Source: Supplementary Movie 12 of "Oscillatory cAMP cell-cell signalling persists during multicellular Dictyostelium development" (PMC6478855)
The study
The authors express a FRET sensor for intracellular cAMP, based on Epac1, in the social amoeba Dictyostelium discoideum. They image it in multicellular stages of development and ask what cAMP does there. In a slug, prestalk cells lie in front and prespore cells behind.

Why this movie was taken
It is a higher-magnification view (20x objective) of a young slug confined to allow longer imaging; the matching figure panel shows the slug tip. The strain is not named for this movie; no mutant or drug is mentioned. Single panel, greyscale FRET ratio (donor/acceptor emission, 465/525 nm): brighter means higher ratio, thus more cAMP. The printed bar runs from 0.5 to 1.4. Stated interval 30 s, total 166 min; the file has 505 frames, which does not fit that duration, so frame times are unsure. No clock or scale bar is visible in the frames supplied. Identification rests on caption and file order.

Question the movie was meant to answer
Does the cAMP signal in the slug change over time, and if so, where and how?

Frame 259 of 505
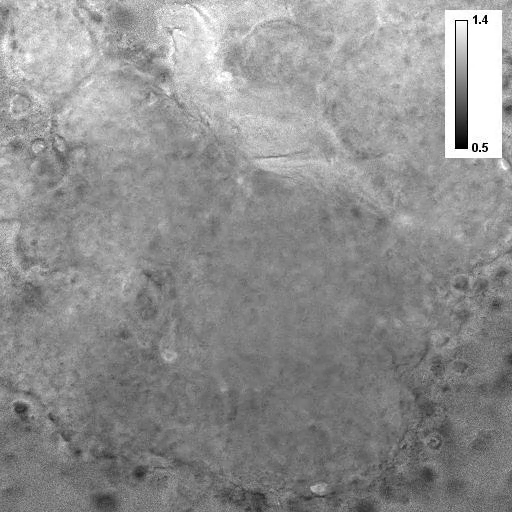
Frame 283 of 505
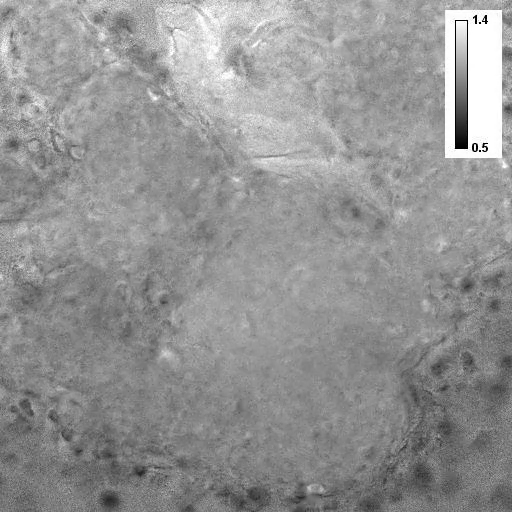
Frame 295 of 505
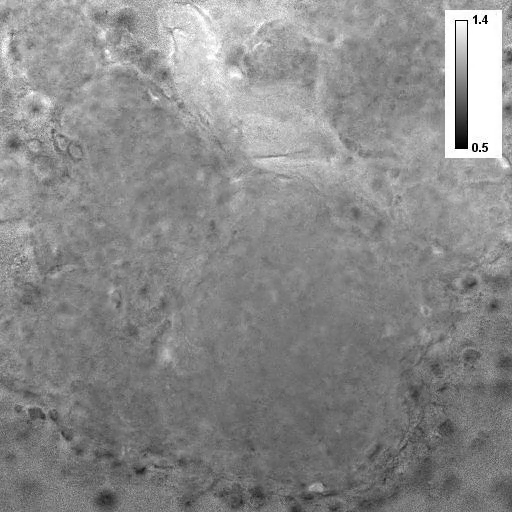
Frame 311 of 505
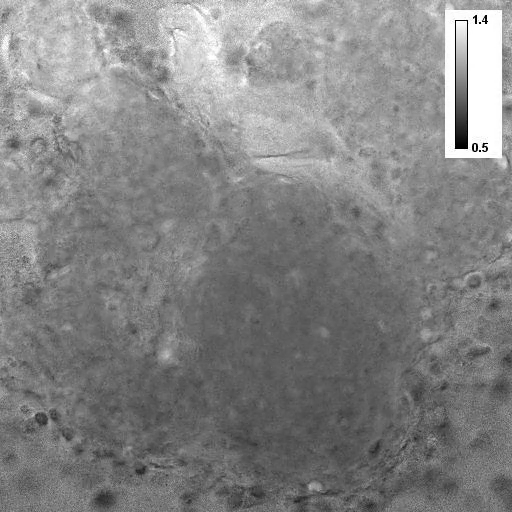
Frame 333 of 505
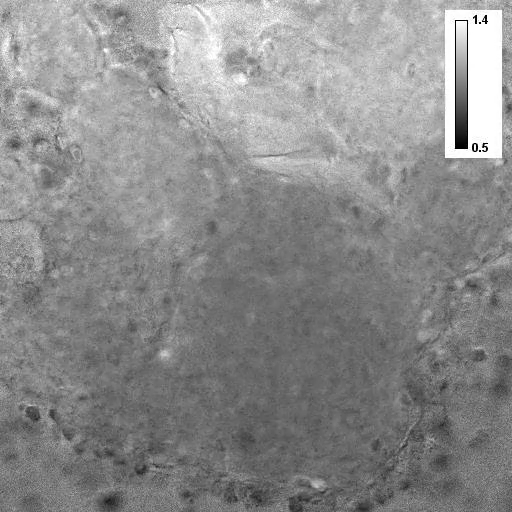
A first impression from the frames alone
Adjoining masses stop sharing one cAMP wave and keep separate rhythms. Seen: the first wave (130-157) runs through the centre and then the lobe. Later the two are often in opposite states: lobe high with centre low or only slightly raised (260-274, 332, 373), lobe low with centre high (397), lobe high with centre falling (425-433). By my notes the centre peaks four times and the lobe about ten. Established: in aggregation, relay usually entrains neighbouring cells to the fastest source. Inference: coupling across the border weakens, or the two masses differ in excitability, phosphodiesterase or pacemaker. Failure to entrain contiguous tissue would mean a slug can hold several cAMP oscillators at once.

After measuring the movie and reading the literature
Neighbouring clumps in rebuilding slug pulse separately
In one recording of a stirred-apart slug rebuilding, two touching clumps first share a cAMP wave, then one pulses about ten times while the other pulses three times; the paper already plots this in its Figure 9.

What cannot be settled comes first. One recording with no z-stack, cell markers or perturbation cannot say why waves fail between the two clumps, or whether their rhythms are truly independent. The one coincidence test leans against independence without deciding it (p = 0.05-0.08, three centre waves).

The first reader saw something real, but in a different experiment from the one the caption names. All 505 frames supplied as Movie 12 are identical to Movie 15, and the field is that of Fig. 9. It shows a slug whose cells were mechanically mixed and left to rebuild, not a confined young slug. My traces at the figure's circles give the published peaks at 30 s per frame.

One wave crosses both clumps around frames 130-156, from the lower centre to the lobe. From frame 250 on, the lobe pulses 10 times and the centre 3 times, and a block map shows the same split. Lobe waves now run from tip to border. Of the 10, three coincide with a full centre wave, one cannot be judged, and the other six of six evoke no full centre wave. Two of those six have a marginal hump in one part of the centre, about what chance gives once or so in 18 comparisons.

Competing centres with poor transmission at the seam fit best. Against a simple picture of two free oscillators, all three later centre waves come within eight frames of a lobe wave, and correlation at +9 frames is still 0.79 in frames 250-380. Against simple driving by the lobe, delays range from +8 to -1 and two of the three centre waves start at the far side. The clumps may also lie at different depths: a seam is visible and the centre is blurrier after frame 250. In Movie 11's confined slug, neighbouring sites mostly match pulse for pulse (19 of 20, 11 of 14, 9 of 9), so nothing here shows that an intact slug holds several oscillators.

The paper reports the core. Fig. 9c plots the same two rhythms and its legend says several competing oscillating centres were set up that then fused. Fig. 10 adds nothing on regeneration. A model in PMC6408547 already gives centres of differing frequency and below-1:1 responses. What is left is the count at the seam and the near-coincidence, both from one mass. The duplicated supplementary file is worth noting for reuse.

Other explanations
1. Skipped-beat response of a slowly recovering centre (about 40%, overlapping). For: 3 of 3 centre waves near lobe waves; slow ramp before each. Against: delays vary from +8 to -1 frames; 2 of 3 centre waves (~391, ~496) do not enter from the lobe.
2. Different focal layers or a thicker mass, so not one tissue (about 40%, overlapping). For: widefield; texture s.d. after frame 250 is 2.5-2.9 in the centre against 4.3-4.9 in the lobe; seam. Against: one wave crossed earlier. Untestable without z data.
3. Every lobe pulse enters the centre weakly with a fixed delay (about 7%). Against: 0 of 6 lobe-only pulses give a hump above null in the middle of the centre, and delays are not fixed. For: marginal humps at 265 and 326.
4. Display, drift or duplicated-frame artefact (<3%): no duplicates; the authors' trace has the same peaks.
5. Probe saturation (<5%): the centre sits at low ratio when it misses beats.

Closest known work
PMC6478855 (source, opened): same recording, same two-site trace, same reading. Left as new: only the kymograph, the 6-of-6 pulse count at the seam and the near-coincidence.
PMC6408547 (opened, passages): model of early aggregation; centres have a range of frequencies, faster ones dominate, and a medium driven too fast answers below 1:1. Same principle, different stage, no experiment of this kind.
PMC6345914 (opened, passages): cAMP oscillations fade as intact slugs form; considers desynchronisation versus disappearance; no neighbouring clumps with different rhythms in the passages read.
PMC10027319 (abstract only): wave frequency and circulation in aggregation.

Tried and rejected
Circular-shift coincidence test: p = 0.08, or 0.05 with main peaks only; inconclusive. Cross-correlation lobe to centre: 0.98 at -9 frames (120-200), 0.79 at +9 (250-380), 0.35 at 0 (380-505); short windows, weak evidence. The 250-380 value speaks for coupling persisting in that window. Evoked responses at 378 and 417 from a check were affected by the centre's own waves; a check redid this for all 10 pulses and only 378 stays unjudged. Movie 11 distant sites (40 v. 310): 10 of 13 matched, r = -0.5, as expected of a travelling phase lag but not proven. Rejected: intact slug tip, duplicate frames, saturation. Cannot be run: cell tracking with markers, z-stack, uncaging.

